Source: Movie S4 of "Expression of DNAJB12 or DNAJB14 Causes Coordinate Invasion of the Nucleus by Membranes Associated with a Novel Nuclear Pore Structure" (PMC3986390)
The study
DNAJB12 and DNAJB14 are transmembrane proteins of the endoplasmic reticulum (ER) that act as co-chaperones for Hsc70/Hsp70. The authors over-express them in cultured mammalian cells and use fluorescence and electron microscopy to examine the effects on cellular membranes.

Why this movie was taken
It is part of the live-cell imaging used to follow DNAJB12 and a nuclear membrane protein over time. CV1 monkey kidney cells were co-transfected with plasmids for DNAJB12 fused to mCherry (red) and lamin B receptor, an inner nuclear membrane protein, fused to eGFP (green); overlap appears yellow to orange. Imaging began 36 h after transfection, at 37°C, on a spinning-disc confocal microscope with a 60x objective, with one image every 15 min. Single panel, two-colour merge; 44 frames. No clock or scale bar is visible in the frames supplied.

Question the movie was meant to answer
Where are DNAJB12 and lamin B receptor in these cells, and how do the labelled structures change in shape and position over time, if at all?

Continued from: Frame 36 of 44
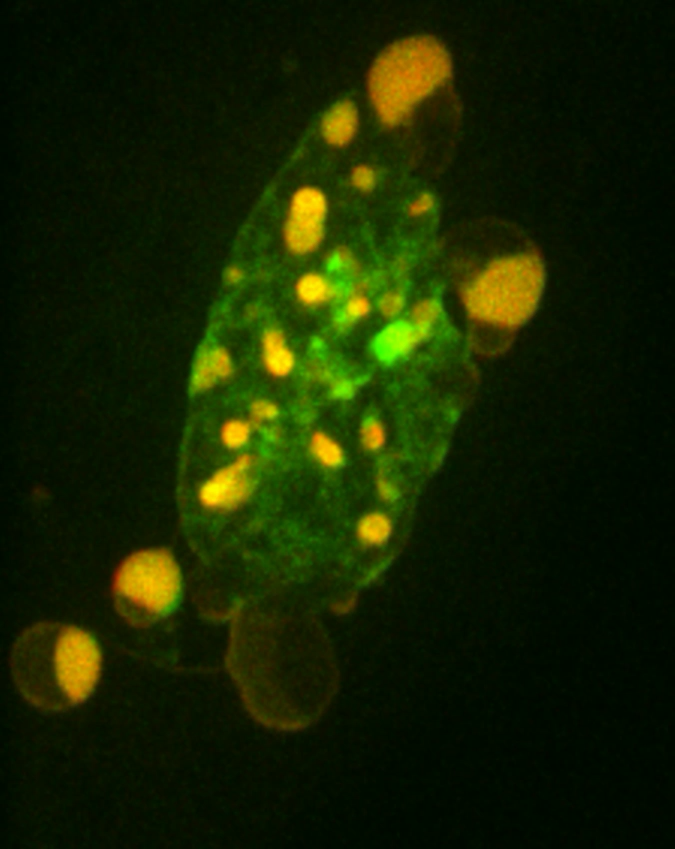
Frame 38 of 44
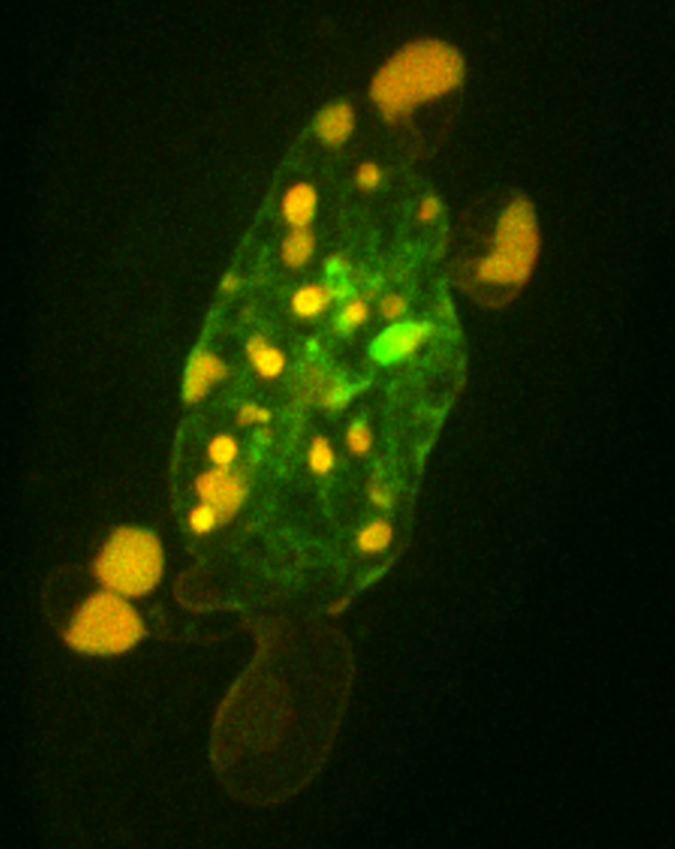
The tethered balloon continues a steady return toward the nucleus, bringing its dense DNAJB12/LBR domain against that of the small lower lobe. The approach is spread over both 15-minute steps, extending a slow inward drift over the previous 90 minutes, and the domains touch by the end with a narrow dark boundary still between them; they have docked or overlap, without visible fusion. The balloon's domain tapers to a point where the thread joins it, suggesting tension through the tether. However, the faintly labelled edge of the cell's cytoplasm lies just beyond the balloon and is itself withdrawing toward the nucleus, so the balloon may instead be carried or pushed in with it. The lower lobe's thin-walled chamber is no longer visible, perhaps drained or turned out of view.

The polar sac lengthens further as its neck narrows, consistent with continued filling and perhaps pulling. The lateral domain bends into a crescent along the far wall, so its rounding was not final; deformation or rotation could explain this.

Within the nuclear outline, the upper oblong body resolves into two spheres and the lower one into a small bright body beside a broader, dimmer one. Such pairs can therefore stay distinct while closely apposed.

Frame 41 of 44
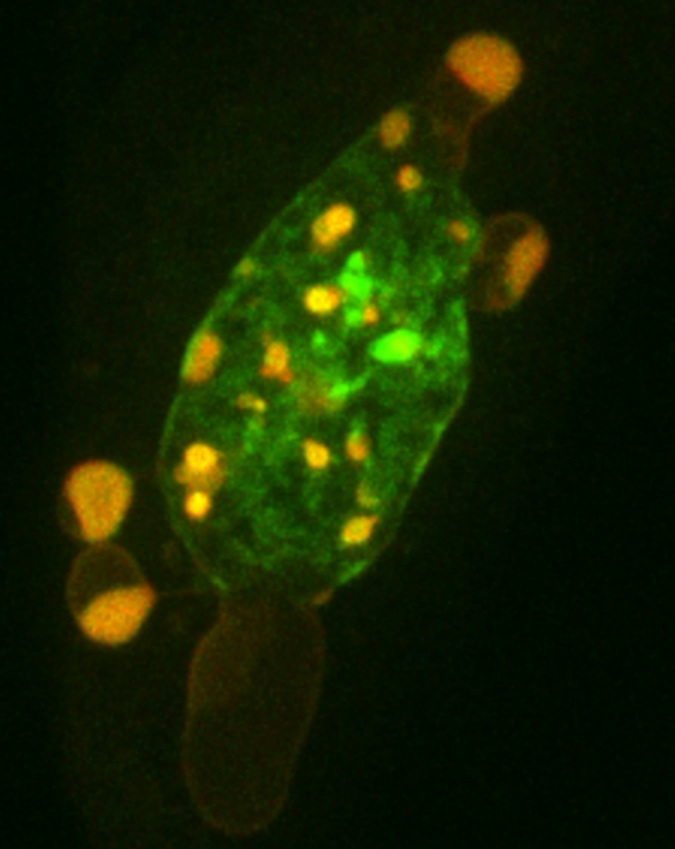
The outer lobes exchange shape and position, but their dense DNAJB12/LBR domains do not fuse. The two domains that had touched begin to part within 15 minutes, and by 30 the tethered balloon's thin-walled chamber reopens between them, showing apposition or overlap rather than coalescence. The balloon's thread persists, and a second faint thread now links the small lower lobe to the nuclear edge, so that lobe too has probably been drawn out on a membrane tether. The cytoplasm's edge beside them keeps withdrawing, and the balloon's own inward drift has stopped by 30 minutes.

The polar sac's narrow neck widens rapidly into a broad base while the neighbouring bleb vanishes. The sac lengthens for the first 15 minutes, then stops advancing. The bleb's membrane may have been absorbed into the sac, though it could have collapsed or left the focus. In the upper balloon, the dense cap rounds up and moves away from the nucleus, stretching its thin-walled part behind it. The lateral crescent rounds, then its dense area falls by nearly half as its lobe shrinks, so this domain is losing or redistributing material as well as deforming.

As the nucleus turns, the two upper bodies overlap into one oblong outline, again not proof of fusion; the lower bright bodies stay distinct.

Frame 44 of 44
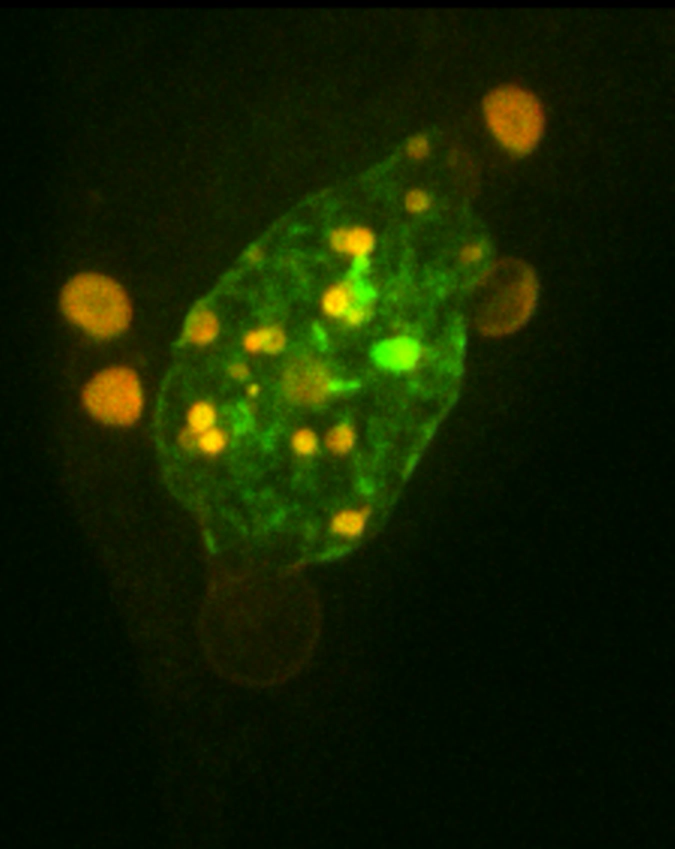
The cell's edge draws in around the nucleus as the outer lobes lose their elongated, fluid-filled parts. Over the last two hours the cytoplasm's edge beside the lower pole has withdrawn by about a third of a nuclear length while the nucleus stayed in place, with nearly all of the final advance at this pole coming in the last 30 minutes. The polar sac shortens and widens within 15 minutes, becomes nearly spherical by 30, then shrinks. Less pulling, loss of lumenal fluid or the retreating cell edge could each do this, and tilt could also reduce its apparent size.

Beside the nucleus, the two tethered domains travel together away from that pole, just inside the cell edge, and round up as their thin walls and threads fade from view. A thread or wall can still be made out after 30 minutes but not at the end. The upper balloon's wall tapers and fades too, leaving a faint remnant at the nuclear pole. These domains may have detached, but tethers could be too faint or out of focus. The lateral crescent loses most of its dense material and becomes a small ring, through spreading or rotation.

Within the nuclear outline, two bright bodies come into contact but stay distinct, and the upper oblong outline again resolves into two. A diffuse central DNAJB12 patch becomes rounder, by condensing or entering focus. The surviving bodies are lasting neighbours, but fewer and dimmer bodies can now be distinguished.

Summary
DNAJB12 enters the ER, whose membrane continues into the nuclear envelope; LBR normally moves through it to the inner nuclear membrane, where lamin B and chromatin retain it. With both over-expressed, this shared membrane is remodelled and then redistributed. At the start (36 h after transfection), many small DNAJB12 bodies lie within the nuclear outline, about half of them already enriched in LBR. By about 3.5 h they are slightly fewer, roughly twice as large on average, and nearly all contain both proteins. Thin-walled lobes inflate and retract within 15–30 minutes throughout; LBR enters their walls from about 1.75 h. Between 3.25 and 7.5 h, DNAJB12 signal within the nuclear outline falls by about a third while that outside rises at least fourfold and the total changes by less than 10%, so membrane is probably moving outward. Around 6.25–6.75 h one lobe is drawn out on a thread, and from about 6.75 to 8.75 h lobe membrane gathers into compact two-protein domains, possibly stacked sheets. From about 8 h the balloon drifts back; from 8.75 h the cell's edge withdraws. By 10.75 h several thin walls have faded, leaving compact bodies beside the nucleus, perhaps detached, and a shrunken polar sac. Fewer than half the bodies seen within the outline at 3.75 h can still be distinguished.

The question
Largely answered for position and shape. Both proteins occupy bodies within the nuclear outline and lobes outside it; LBR also marks the rim, a meshwork and patches with little DNAJB12. Overlap is partial at frame 1 and strong by frame 16. Inner bodies enlarge (frames 1–14), then keep much of their arrangement while the nucleus turns by about 90 degrees, but their total area halves by frame 44. Outer lobes inflate, stretch and gather dense domains (frames 16, 26, 28, 36), and several lose visible walls by frame 44. The flat view cannot prove that bodies are inside the nucleus, or prove fusion or detachment. Other recordings help: HeLa side views (Movie S2) place bodies just inside the LBR rim, a tomogram (Movie S1) shows a double-membrane body entering at an atypical nuclear pore, and in dividing HeLaM cells (Movie S3) bodies disappear in mitosis and re-form in both daughters. Without a DNAJB12-negative or LBR-only control, the movie cannot assign the cause. Bleaching, focus and protein loss may contribute to the fading after frame 33.

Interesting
First, both proteins leave the nuclear outline as the outer lobes gain them, with a nearly constant sum (frames 14–31). This suggests that excess envelope membrane is extruded, with moderate confidence. LBR must then escape its inner-membrane retention, through saturation or an effect of DNAJB12. Photoconverting the inner bodies would test the transfer directly; graded LBR expression and a J-domain mutant of DNAJB12 that cannot stimulate Hsc70 would separate the explanations.

Second, dense DNAJB12/LBR domains sit within thin-walled lobes, merge and round up (frames 32–36). They may be membrane stacks. In other cells, stacked ER grows by taking in membrane at its edge and compacting it, and stays mobile and reversible (PMC8430881). Correlative electron microscopy and photobleaching would test this. Tag-driven stacking is less likely for monomeric mCherry, since calnexin fused to it or to dimer-prone tags stacks ER equally well (PMC2737311), but a monomeric eGFP on LBR would be a useful control.

Third, a balloon leaves on a thread and slowly returns (frames 28–39), while the cell edge withdraws from frame 36. In another CV1 cell (Movie S5), outer bodies remain on several threads to the nuclear surface for hours, which supports true membrane tethers. Whether the tether, motors or cell retraction drives the return is open; fast three-dimensional imaging with a plasma membrane marker and microtubule or actin inhibitors could tell.

